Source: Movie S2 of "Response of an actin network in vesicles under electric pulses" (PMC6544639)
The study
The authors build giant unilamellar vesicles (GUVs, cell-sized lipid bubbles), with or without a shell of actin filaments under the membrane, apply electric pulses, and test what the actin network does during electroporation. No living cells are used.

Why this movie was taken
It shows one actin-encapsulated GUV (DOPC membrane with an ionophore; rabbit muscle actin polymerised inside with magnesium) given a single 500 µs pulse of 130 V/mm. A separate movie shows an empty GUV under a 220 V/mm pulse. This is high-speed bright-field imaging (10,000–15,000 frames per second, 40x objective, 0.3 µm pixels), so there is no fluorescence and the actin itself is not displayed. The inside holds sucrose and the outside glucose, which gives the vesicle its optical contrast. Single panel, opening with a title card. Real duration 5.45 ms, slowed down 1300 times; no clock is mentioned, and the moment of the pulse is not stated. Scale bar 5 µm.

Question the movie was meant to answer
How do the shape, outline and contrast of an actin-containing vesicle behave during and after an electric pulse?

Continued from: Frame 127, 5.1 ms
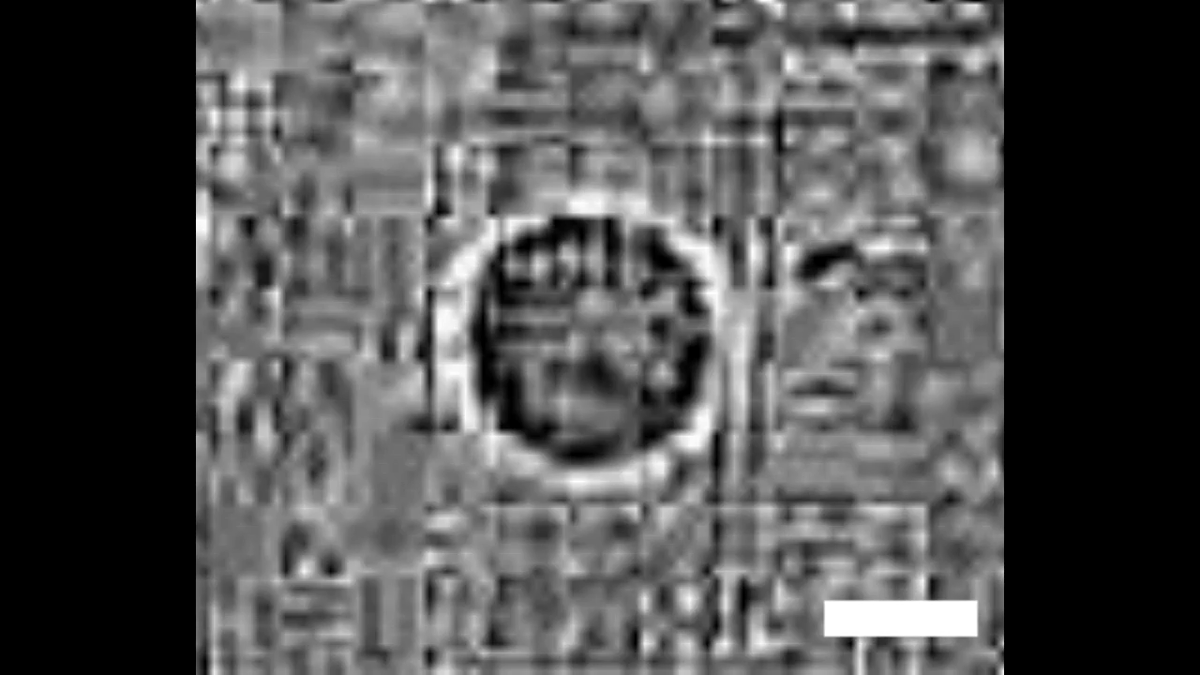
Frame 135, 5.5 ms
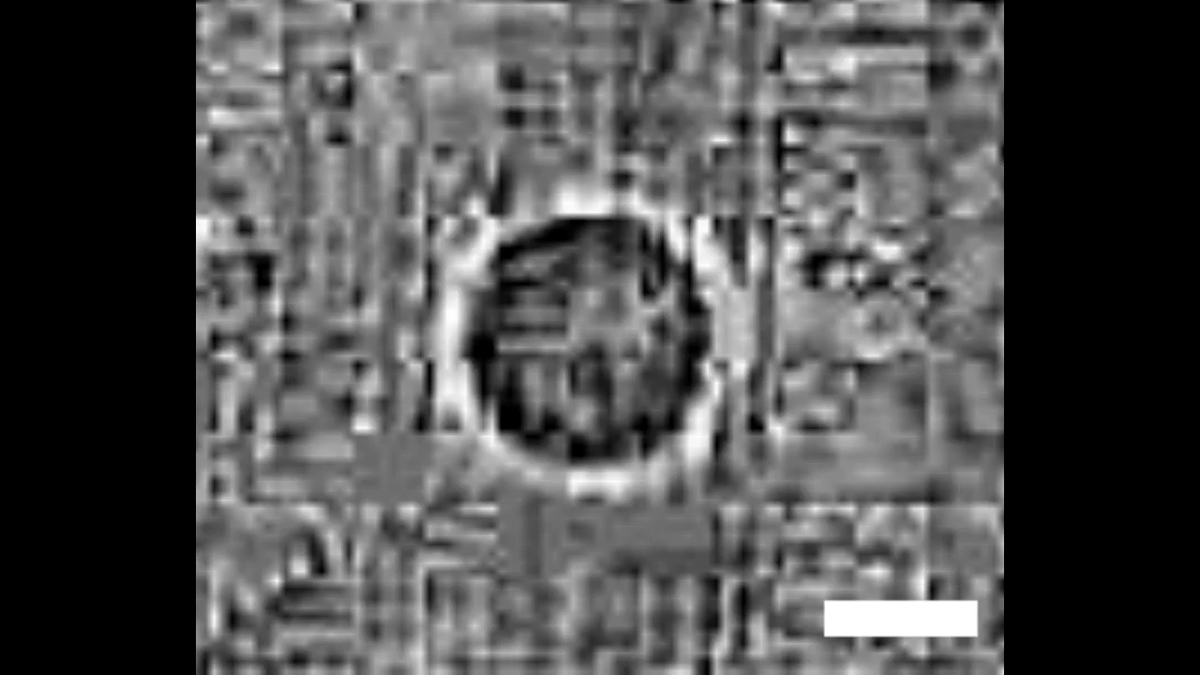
The vesicle ends the movie at rest, about 0.4 µm toward the cathode from where it began. The bilayer is still closed and about 8 µm across, with no renewed stretch, no resolvable gap and no clear further movement. The halo is round to within measurement error, while the dark inner edge reads about 4% shorter along the former field axis, a difference of one camera pixel. The lumen's changing dark and light mottling and the angular stretch of halo on its upper anode-facing side follow compression blocks, so they show neither actin rearrangement nor solute exchange.

The record stops roughly 2.6 ms after the field marking disappeared, which limits what it can test. That is long enough to catch elastic recoil or a large, lasting pore, but too short for slower consequences. Sugar leaking through small pores, and any filament loss as magnesium or other ions escape, would probably take seconds or more to show.

The movie therefore supports a small, largely reversible stretch without visible rupture. Whether actin limited that stretch, or survived the pulse, would need labelled filaments and longer imaging, alongside the matched empty vesicles.

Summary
The system is a passive cell model: a fluid DOPC bilayer holding sucrose, with actin filaments as a cortex-like layer underneath. A field charges the insulating membrane and pulls on the two poles facing the electrodes; membrane tension, and possibly actin elasticity, pull back.

From 0 to 1.2 ms the vesicle is closed, still, round to within about 2% and about 8 µm across. The field marking is on by 1.3 ms, when the vesicle is probably already about 5% longer along the field. In the held image at 2.1 ms it is stretched (authors' a/b = 1.07) and has moved about 0.7 µm toward the cathode. At 2.8 ms the marking is gone and the stretch is only partly released; the dark edge is round within about 0.3 ms of real time. The vesicle then slides back about 0.3 µm toward the anode, slowing by the end, and stays closed to 5.5 ms.

Stretch along the field can come from a better-conducting lumen or from a fully charged membrane, so the shape alone does not settle which. Playback is slowed and then paused during the pulse, so later labels run about 1 ms ahead of real time if each new image is one exposure of about 0.1 ms.

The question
The movie answers partly. The shape is the clearest result: the vesicle stretches by about two camera pixels and recovers, so the deformation is small and largely reversible. The dark edge ends about 4% short along the field while the halo ends round, so the final shape is uncertain by one camera pixel. The outline shows no micrometre-sized opening or collapse, although compression hides fine breaks. In the companion empty vesicle the same measure of edge contrast fell by two thirds at the anode-facing pole; here that pole keeps its contrast. Persistent contrast argues against rupture but cannot exclude nanometre pores or slow sugar leakage.

The movie does not show whether actin caused the small response, because actin is invisible and the empty vesicle was larger and pulsed at a higher field. A review reports from this study that actin vesicles deformed less, formed no macropores and stayed permeable longer than empty ones (PMC7281591), which fits what is seen here.

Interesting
First, the vesicle moves toward the cathode and then recovers nearly half the distance. About 0.7 µm over some 0.4 ms is between 1 and 2 mm/s, which needs only a modest surface potential. A neighbouring fleck moves out and partly back with it, while a speck on the anode side does not move, which favours local fluid flow over electrophoresis of the vesicle alone. The empty vesicle shows no such cathodeward shift. I am confident of the movement, not its cause. Reversing polarity and adding neutral tracer beads would separate flow from vesicle charge, for example from bound magnesium.

Second, the halo looks wider at both electrode-facing poles after the pulse, but not at the sides, and rim contrast is somewhat weaker at the cathode-facing pole. This could reflect local sucrose escape through polar pores, but the outer border on the anode side stays fixed while the inner edge moves, which suggests compression. My confidence is low. Uncompressed recordings and a membrane-impermeant dye would test it.

Third, most of the stretch is lost quickly, with perhaps a slower remainder, so any actin layer still attached either recoiled elastically or was too weak to hold the bilayer deformed. Repeated pulses reduced the fluorescence of the actin cortex in this study (PMC7281591), so a single quick recovery does not show an intact shell. Confidence is moderate for recovery, low for actin's role. Repeated pulses on labelled-actin and matched empty vesicles at equal field would test it.

